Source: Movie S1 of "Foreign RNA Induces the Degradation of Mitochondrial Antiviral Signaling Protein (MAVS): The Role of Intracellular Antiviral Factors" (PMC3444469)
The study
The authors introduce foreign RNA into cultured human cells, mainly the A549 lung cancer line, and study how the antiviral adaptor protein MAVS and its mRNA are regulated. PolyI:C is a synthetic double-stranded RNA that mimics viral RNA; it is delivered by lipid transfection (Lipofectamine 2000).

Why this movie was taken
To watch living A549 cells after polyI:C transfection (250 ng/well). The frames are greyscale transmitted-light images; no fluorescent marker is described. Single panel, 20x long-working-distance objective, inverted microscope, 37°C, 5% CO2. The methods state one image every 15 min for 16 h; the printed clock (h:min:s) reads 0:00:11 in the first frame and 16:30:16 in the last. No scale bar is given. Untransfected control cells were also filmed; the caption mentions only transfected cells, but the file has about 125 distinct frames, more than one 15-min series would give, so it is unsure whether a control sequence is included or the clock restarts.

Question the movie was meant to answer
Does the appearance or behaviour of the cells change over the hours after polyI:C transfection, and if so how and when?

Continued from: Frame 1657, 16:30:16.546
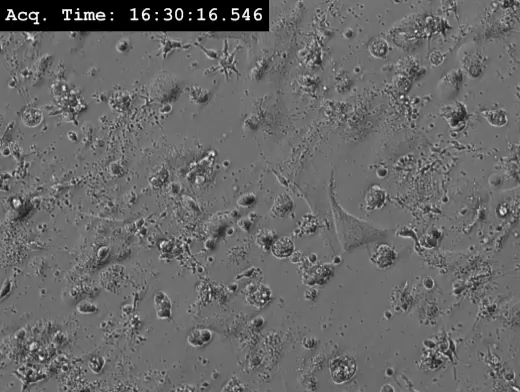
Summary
A549 cells take up lipid-delivered polyI:C. In other work, RIG-I and MDA5 sense such RNA and signal through MAVS, while PKR and RNase L act in parallel; none of this signalling is visible here. At first the cells form a spread, mostly healthy sheet. One cell is already a granular sphere; it blebs at 0:45 but stays whole, becomes a wedge by 4:00, re-rounds by 9:00 and never fragments in view. For about 3 h the sheet looks normal and a central cell divides by 2:00. The first attached cell collapses by 3:30, while a left-edge cell probably divides at about 3:15. Deaths then become a scattered wave after about 5:15, and although another cell divides by 6:45, losses mount unevenly from 8:15 to 14:30; rough, corpse-like texture grows from about 4% of the field at 4:30 to about 40% by 14:30. Each dying cell typically retracts, shrinks and blebs within 15–30 min, which favours apoptosis, probably with caspase-driven actomyosin contraction. Corpses then scatter into small bodies or become smooth-rimmed; some swell and fade, probably secondary necrosis. By 15:45 few attached cells remain to die, and at 16:30 one triangular cell is clearly still spread.

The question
Yes: the cells change from a spread, occasionally dividing sheet to almost complete, apoptosis-like death. The movie shows this clearly. The intact sheet at 0:00 sets the baseline, the first collapse comes between 3:15 and 3:30, scattered blebbing heaps are established at 6:30, loss is widespread by 11:45 and 14:00, and nearly all cells are dead at 16:30. The cause is only partly answered. A delayed, staggered response fits polyI:C sensing, but the clock never restarts to show a control, and lipofection alone can trigger caspase-dependent death (PMC10711006), so a lipid-only or inert-RNA control would be needed. Caspase activity and MAVS's role are not tested. In other work on A549 cells, transfected polyI:C still killed MAVS- or PKR-deficient cells, whereas loss of RNase L protected them and apoptotic caspase activity was measured (PMC5404912), so this death should not be credited to MAVS by default.

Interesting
1. Attached cells die anywhere from 3:30 to about 16:15, yet each typically collapses quickly. Cells probably differ in polyI:C dose, signalling or anti-apoptotic protein; close-set deaths leave room for local signals. The spread is clear, its cause unknown. Labelled polyI:C with a live caspase reporter, with and without interferon-receptor blockade, would test it.

2. Corpses end differently, even side by side: some scatter, some become rim-bounded, some swell and fade, and some bear branching strands, as near the top at 16:30. One thickened cell near the top left faded to a dark core by 13:30 without ever blebbing. Timing of membrane failure or cytoskeletal breakdown may decide. I am confident of the different fates, less of the mechanism. Annexin V, a membrane-impermeant dye, and ROCK1 or pannexin inhibitors could test it.

3. I saw no division after 6:45. Cells may stop entering mitosis before they die, perhaps through translation shutdown, but divisions were too few to be sure. A FUCCI cell-cycle reporter in PKR- or RNase L-deficient cells, compared with lipid-only controls, would test it.

